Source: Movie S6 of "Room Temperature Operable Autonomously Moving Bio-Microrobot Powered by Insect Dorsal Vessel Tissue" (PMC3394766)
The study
The authors excise the whole dorsal vessel, a spontaneously contracting muscle tissue, from larvae (inchworms) of the moth Ctenoplusia agnata, mount it on a PDMS base with micropillars, and test it as an actuator in culture. A first prototype was followed by a redesigned version with a thinner (0.20 mm), wider (1.35 mm) base and fewer, thicker pillars (150 µm diameter), kept only around both ends.

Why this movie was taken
It records the redesigned device after 10 days of culture, once turned over so that its pillars face the dish bottom. Single-panel zoom-microscope view of part of the device, in culture medium; no fluorescent marker and no electrical or chemical stimulation. No label in the frames identifies the tissue. Three devices were tested; which one is shown is not stated. The recording covers 1 min, played 6 times faster than normal (300 frames, so about 0.2 s per frame). Scale bar 300 µm.

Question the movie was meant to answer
What, if anything, happens to the position and shape of the device over one minute, and in which direction and how fast does any change occur?

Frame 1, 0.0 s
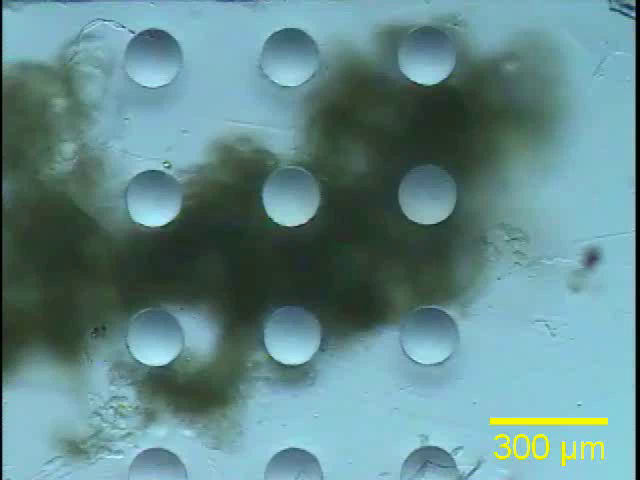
The system is an insect heart used as a motor. A caterpillar's dorsal vessel is a muscular tube that normally pumps hemolymph forward. In insects generally, its beat is myogenic: rhythmic depolarization of the muscle cells raises cytosolic calcium, actin and myosin shorten the wall, and relaxation follows as calcium is cleared. The excised vessel can therefore beat without nerves or stimulation, and insect tissue typically tolerates long culture at room temperature.

Here the dense, light-absorbing tissue, unlabelled but presumably the dorsal vessel with attached fat body or pericardial cells, runs obliquely among the pillars as a thick band with irregular lobes. It still forms a continuous mass after 10 days, though bulk alone does not prove that its muscle is alive. The pillars, about 150 µm wide, look round and evenly spaced, so no strong bending is evident.

With the pillars facing the dish, each contraction could flex the base or drag the pillar tips. A back-and-forth beat gives net travel only if something is asymmetric, such as grip at the two ends or the speeds of shortening and relaxation. One frame cannot show beating, so the test is whether tissue and pillars oscillate, shift together, or stay put, judged against marks known to lie on the dish.

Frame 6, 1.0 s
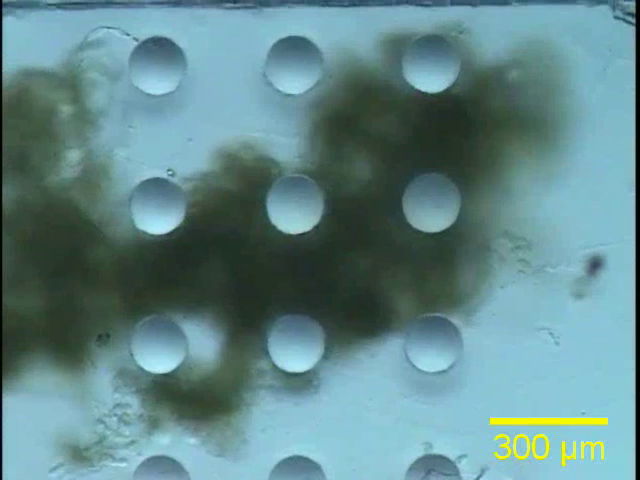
The device is jerked forward while part of its tissue moves against the pillars, as expected if muscle is pulling on the base rather than riding on it. Pillars, base edge and nearby specks shift together by about 22 µm, some 20 µm away from what is probably the base's edge and 10 µm along it, toward where the tissue band ends. That edge comes further into view at the rear, and pillar spacing stays the same, so the base here moves as a unit.

The motion is uneven. The array first backs up about 5 µm, jerks forward and sideways within about 0.2 s, and then advances by some 5 µm per frame. Tissue beyond the last pillar column, probably where the band spans toward the device's middle, shifts about 10 µm away from the pillars by 0.4 s and returns by 0.8 s. A muscle twitch that briefly overcomes friction at the pillar tips would fit both, with the slower advance reflecting relaxation or elastic recoil. This is a guess: soft tissue could also lag behind a jerked base, one second does not establish a rhythm, and no mark clearly fixed to the dish excludes stage or fluid movement.

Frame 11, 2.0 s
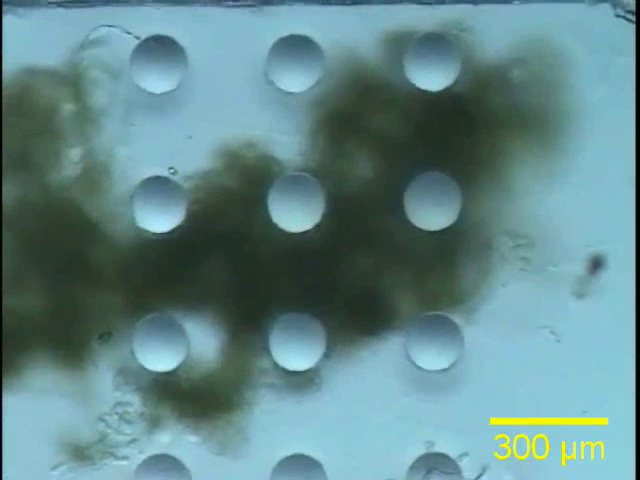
The device rocks backward and partly recovers just as the tissue beside its innermost pillars is pulled away from them, as expected of a motor driven by muscle that alternately shortens and relaxes. After creeping forward by only a micrometre or two, the pillars, the specks beside them and the base's edge reverse together. They slip back roughly 13 µm, most of it between 1.4 and 1.6 s, pause until 1.8 s, then move forward again by about 5 µm. The second ends about 5 µm behind where it began, with a few micrometres of sideways shift, so the earlier advance was not steady travel.

During the slip, tissue past the last pillar column moves about 7 µm along the base's edge relative to the pillars and returns by 2.0 s. The base itself barely moves sideways then, so passive lag of soft tissue explains this poorly, and local contraction becomes more likely. The backward stroke is therefore probably the contraction, though vibration or sloshing of the medium remains possible. Two such pulls in two seconds, just over 1 s apart, only hint at a rhythm.

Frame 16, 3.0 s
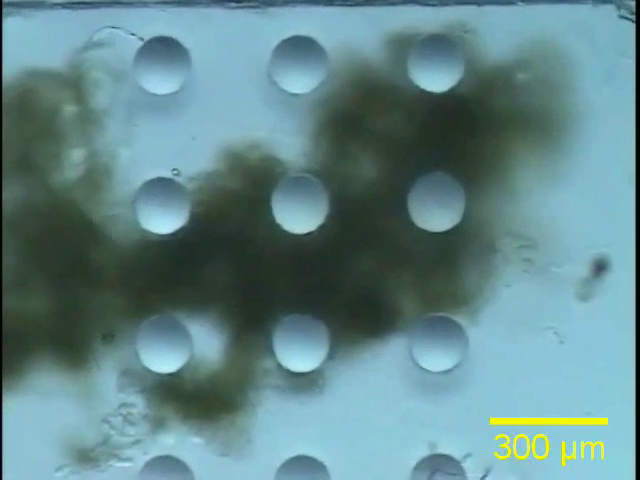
The device now traces a small bent path instead of retracing one line, so whatever drives it pulls in more than one direction. It advances about 8 µm away from the base's edge by 2.4 s, then slides some 14 µm along that edge until 2.8 s, toward where the tissue band ends. By 3.0 s it has given back roughly 8 µm of the slide and a little of the advance. The net shift is about 10 µm sideways and 3 µm forward.

As the device slides, the tissue beyond its innermost pillars moves the other way relative to them, by about 8 µm between 2.4 and 3.0 s, and it stays displaced when the device turns back. Contraction of this stretch could do that, but so could lag behind the slide, which here lies along the same line. In insect hearts generally, contractile fibres wrap the tube circularly or helically, so a beat in an obliquely mounted vessel could load the base both across and along its edge, with tip friction steering the result. That is a guess. Pillar spacing and the main tissue band between the pillars hold. The tissue is displaced again after just over 1 s, compatible with slow beating, but the device's direction differs, so a rhythm remains unproven.

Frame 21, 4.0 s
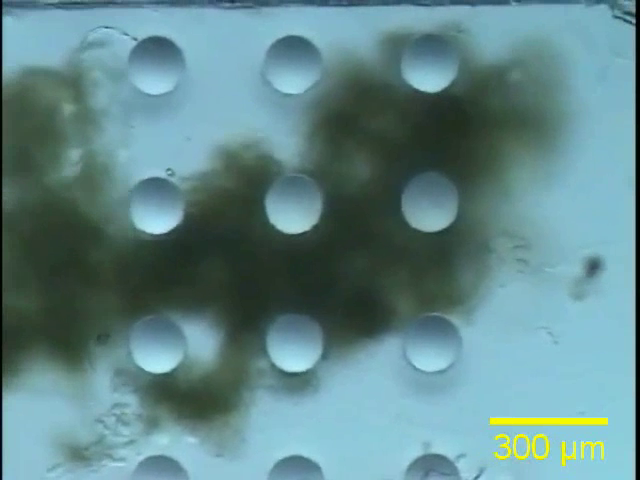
The device is pulled quickly sideways and then creeps partway back, which fits a brisk muscle contraction followed by slower relaxation or elastic recoil of the base. Pillars and base slide about 15 µm along the base's edge in the first 0.2 s, toward the thicker side of the tissue band. They go another 7 µm by 3.4 s while slipping about 5 µm backward. From then on the device creeps forward and sideways by a few micrometres per frame at most, so it ends about 15 µm to the side with almost no net advance. This stroke more than cancels the previous second's sideways slide, so that slide was not lasting travel.

The tissue takes part visibly. Beyond the innermost pillars it is pulled farthest toward the device's probable middle at 3.2 s, then swings back some 17 µm past its resting place by 4.0 s. In the same half second, a lobe between two pillars of the middle row starts to bulge into the clear space beside it, while those pillars hold their spacing. Local contraction is thus the simplest reading, and the quick sideways stroke probably its effect. The backward slip follows the one at 1.4–1.6 s by just under 2 s, still too few cycles to show a rhythm.

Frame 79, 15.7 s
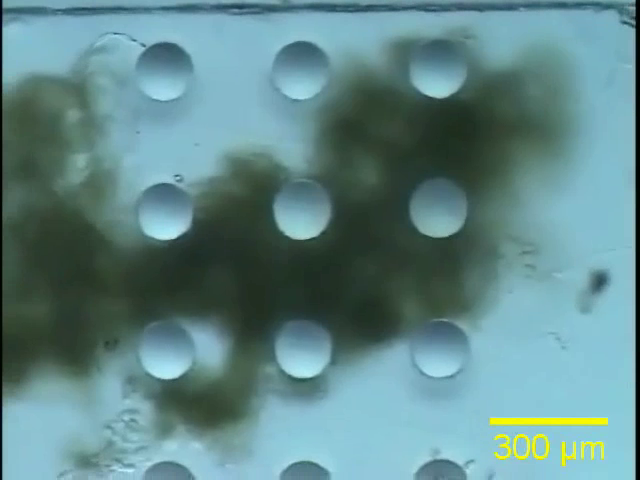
The tissue now contracts visibly at more than one place and pace while the base is rocked as one piece. Beside the innermost pillars it is pulled toward the device's probable middle about every 1.4 s, by roughly 5 to 20 µm, usually as the device slips backward. The lobe between two middle-row pillars bulges by about 10 to 15 µm on a slower cycle, from 4.0 to 5.8 s and again from 11.8 to 13.8 s. The device is also snapped sideways, back from where the band ends, near 7.4, 11.0 and 15.0 s, nearly 4 s apart. These regular beats fit myogenic muscle with several active sites.

By 11.6 s, just after a 27 µm backward slip, the pillars are almost where they were at 4.0 s. They then advance about 20 µm in 0.4 s and another 15 µm by 13.6 s, slip back and regain that ground, and fall back about 13 µm between 15.3 and 15.7 s. Against 4.0 s, the array ends about 15 µm forward and 20 µm sideways, toward where the tissue band ends. The advance, just over 1 µm/s on average, is smaller than the rocking itself, so lasting travel is not yet shown.

One dark fragment beside the tissue moves about 20 µm farther forward than the pillars, so it is at most loosely attached. Local flow or a tether probably moves it.

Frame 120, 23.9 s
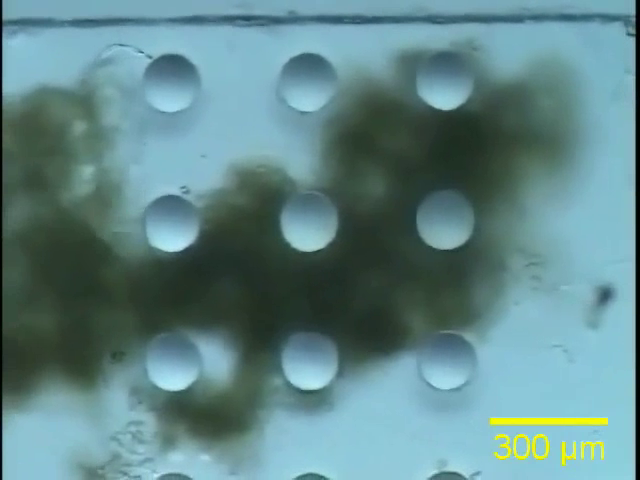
The device now keeps part of each advance, as expected if rhythmic muscle pulling is rectified into travel by unequal grip of the pillars on the dish. From 15.7 to 23.9 s, pillars and base edge move together about 30 µm forward and nearly 20 µm sideways, toward where the tissue band ends. The array gains just over 20 µm by 19.9 s and another 17 µm or so by 20.5 s. It is then pushed about 20 µm sideways by 22.1 s and snapped some 25 µm back by 22.9 s, and it slips back more than 10 µm. A similar sideways return comes near 19.1 s, so the pace of just under 4 s continues.

Its forward extreme near 21.9 s lies more than 20 µm beyond that at 13.6 s, so phase alone does not explain the gain. Since 4.0 s, the advance totals about 45 µm, roughly 2 µm/s, which supports lasting travel.

The lobe between the middle-row pillars bulges again from 20.1 to 21.9 s, about 8 s after its last bulge, and tissue at the innermost pillars is still pulled about every 1.4 s. Local contraction thus accompanies the travel, while pillar spacing holds. Tip friction as the rectifier is a guess, and without a dish-fixed mark, drift superimposed on rocking remains possible. The dark fragment now largely follows the pillars, favouring a loose tether.

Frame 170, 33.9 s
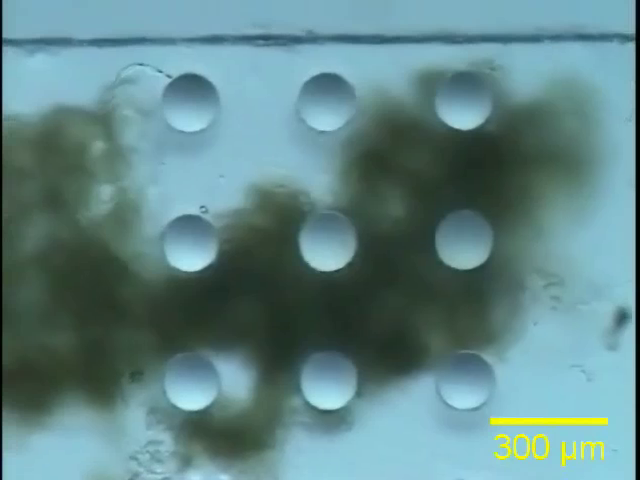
The device now travels by more than its own rocking, with the muscle still beating after 10 days of culture and the pillars probably gripping unequally. From 23.9 to 33.9 s, pillars and base edge shift together about 50 µm forward and nearly as far sideways, toward where the tissue band ends. That is roughly 7 µm/s along a diagonal from end to end. The interval starts just after a sideways return and stops on a sideways push, however, so the underlying rate is lower, nearer 4.5 µm/s.

The gain comes unevenly. Most of the advance is made by 29.9 s. The device then rocks back and forth by about 7 to 17 µm, adding less than 10 µm forward by 33.9 s, while a late stroke carries it some 15 µm sideways. Perhaps the pillars stick for several beats, then release.

Tissue at the innermost pillars is pulled toward the device's probable middle about every 1.4 s, and the lobe between the middle-row pillars bulges once more from 27.5 to 29.1 s, nearly 8 s after the last time. Pillar spacing stays constant, without visible rotation, so the base carries this local force as a nearly rigid plate. Uneven drift, without a dish-fixed mark, is not excluded.

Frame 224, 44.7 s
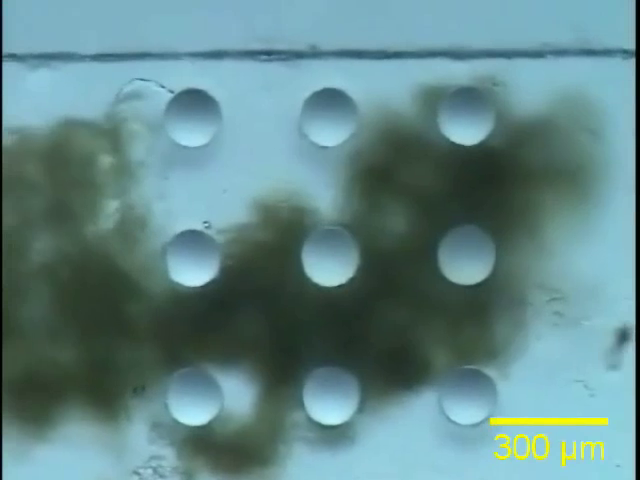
The device keeps gaining ground in both directions between strokes, although one large sideways return hides part of it. From 33.9 to 44.7 s, pillars and base edge advance together by nearly 40 µm, 3.5 µm/s, but end only about 6 µm farther sideways. Nearly all the missing sideways travel is lost at once: between 34.1 and 34.7 s the array snaps about 25 µm back along the edge and almost 20 µm backward. From there to 44.7 s it regains about 35 µm sideways, so the diagonal course continues.

Further sideways returns follow near 38.7 and 42.5 s, about 4 s apart. In the last, between 42.1 and 42.7 s, the array is thrown almost 20 µm backward and as far sideways. The sideways part is recovered by 43.3 s, and the forward position is regained and slightly exceeded by 44.7 s.

In each of these three kicks, tissue at the innermost pillars is pulled strongly, by more than 10 µm, toward the device's probable middle. The bulging lobe swells after the first and third, from 35.3 and from 43.5 s, for just under 2 s each. A brisk contraction followed by elastic recoil of the base would produce this, so the backward stroke is probably the contraction. Pillar spacing is unchanged. Persistent gain strengthens the case for travel, but superimposed drift is not excluded.

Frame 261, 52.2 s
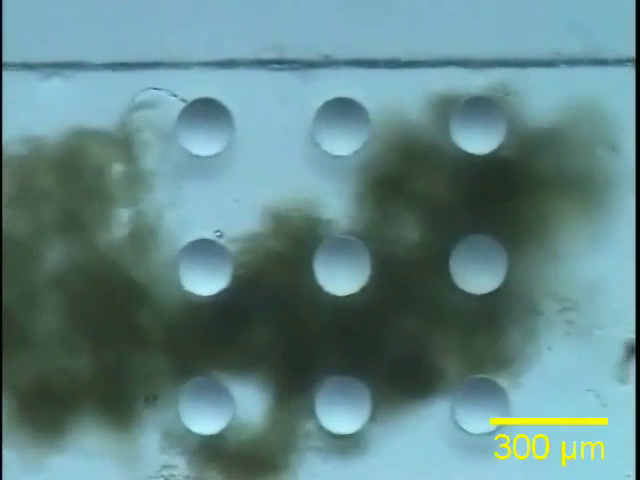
The device is still travelling diagonally, as expected if successive muscle strokes leave it displaced both across and along the base's edge. Pillars and edge end about 24 µm farther forward and 30 µm sideways, toward where the tissue band ends, averaging roughly 5 µm/s along the diagonal. Nearly all the net sideways gain is present by 48.2 s, whereas the net forward gain comes later.

The strongest stroke comes at 46.2–46.6 s, when the array is thrown about 25 µm backward and nearly 20 µm back along the edge. A weaker one follows at 50.2–50.6 s, keeping the 4 s pace of the sideways returns. Tissue at the innermost pillars is pulled toward the device's probable middle in both, most strongly in the second.

Backward extremes near 49.2, 50.6 and 51.8 s keep the faster rhythm of roughly 1.4 s, compatible with slow spontaneous beating. The last lies about 12 µm ahead of the other two, and a further forward stroke follows, so the device keeps ground between strokes. The lobe between the middle-row pillars has been bulging since 51.0 s, again nearly 8 s after its last onset.

Since 4.0 s the advance totals about 160 µm, just over 3 µm/s. Pillar spacing still holds, so local tissue contraction moves the base here without visibly deforming it. Superimposed drift remains possible.

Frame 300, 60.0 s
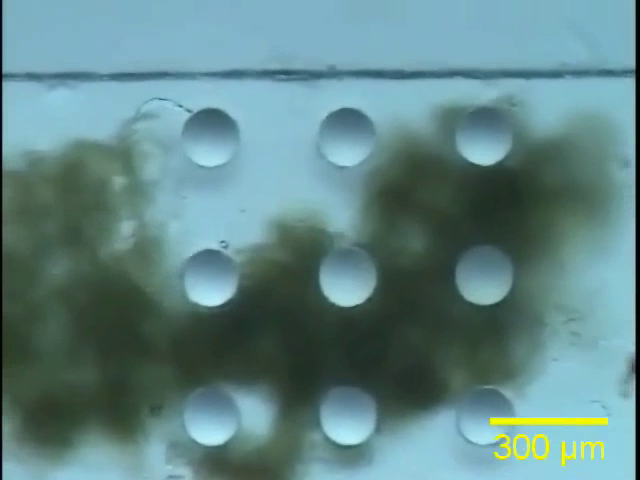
The muscle keeps its beat to the end, but not every beat gains ground, so the device mostly rocks and finishes on a forward stroke. At 56.0, 57.0 and 58.6 s the pillars are back about where they were at 52.2 s. Between 58.0 and 58.6 s the array slips back some 24 µm and more than 10 µm sideways. It regains about 19 µm by 59.0 s, dips by almost 10 µm at 59.6 s and ends roughly 10 µm farther on. The quick slip and slower return fit contraction followed by elastic recoil, though that is a guess.

Tissue at the innermost pillars is pulled about every 1.4 s, and the sideways returns near 54.4 and 58.2 s are again almost 4 s apart. The bulging lobe relaxes by 52.8 s and swells anew from 59.0 s, its eighth onset at intervals of nearly 8 s.

The interval's roughly 27 µm of advance and 14 µm of sideways gain partly reflect stroke phase. Even so, the travel since 4.0 s, about 185 µm forward and 135 µm sideways, or 4 µm/s along the diagonal, far exceeds one stroke. Pillar spacing holds, so the base does not visibly deform here. A faint oblique mark outside the base, uncovered as the edge withdrew, stays put while the device moves past it. If it lies on the dish, stage drift does not cause the recent motion; if it lies in the optics, drift could still contribute.

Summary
The device is very probably driven by dorsal vessel muscle that still beats after 10 days in culture, because the tissue visibly moves against pillars that keep their spacing. In insects generally, this beat is myogenic, calcium-dependent and has no single fixed pacemaker site (PMC11213956), and lepidopteran dorsal vessel cells have contracted at room temperature for 18 days (PMC3280324).

Two local movements recur. Tissue beside the innermost pillars is pulled about every 1.4 s, by roughly 5 to 20 µm, toward the device's probable middle, usually as the device slips backward. A lobe between two middle-row pillars bulges for about 2 s every 8 s. The device slips backward with the first rhythm and is snapped sideways about every 4 s. The kymograph shows the backward slips as teeth on a descending pillar edge, so rocking and net gain coexist.

For the first 4 s the device mainly rocks. By 15.7 s it has gained about 45 µm (nearly 3 µm/s), and from then on it averages 4 to 5 µm/s. The backward slip is probably the contraction and the slower advance relaxation or recoil. Unequal pillar grip may turn this rocking into travel, but grip is not seen directly.

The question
The movie answers position and speed clearly, shape partly, and cause by strong but indirect evidence. Between 0.0 and 60.0 s the device moves about 200 µm away from its visible base edge and 145 µm along it, toward where the tissue band ends. That is about 250 µm diagonally, or 4 µm/s on average, well beyond single strokes of roughly 10 to 25 µm. Four pillar rows fit the 1.35 mm base width below that edge, so it is probably a long side, and the device travels more across its long axis than along it.

Pillar spacing changes by less than about 2 µm and rotation is negligible, so the base here does not visibly deform while the tissue does. Bending in depth or elsewhere would be missed. A faint mark outside the base stays put during the last 12 s, which argues against stage drift if it lies on the dish, but it could lie in the optics. Fluid drift is not excluded.

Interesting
1. The device travels at a steep angle, roughly 70°, to the visible tissue band. Grip or off-axis loading, rather than muscle direction alone, may steer it. The angle is fairly sure, but the band may not follow the vessel axis. Staining muscle actin and tracking the whole device would test this.

2. Rhythms near 1.4, 4 and 8 s coexist, and the lobe bulges after every second sideways return. Several stretches of vessel may beat at their own pace, or one may follow another at half its rate. The periods are sure, their sources are not. Calcium imaging alongside tracking would show which site drives which stroke; stopping contraction reversibly should abolish both rocking and travel if muscle drives them.

3. The dark fragment beside the tissue gains nearly 25 µm on the pillars by 15.7 s and some 45 µm by 44.7 s, mostly forward, while drifting about 15 to 20 µm back along the edge. It leads rather than trails, which could mean flow stirred by the vessel, a bulk current or a shifting tether. The lead is fairly sure, its cause unknown. Tracer beads and marks on the dish, with and without beating, would separate these.

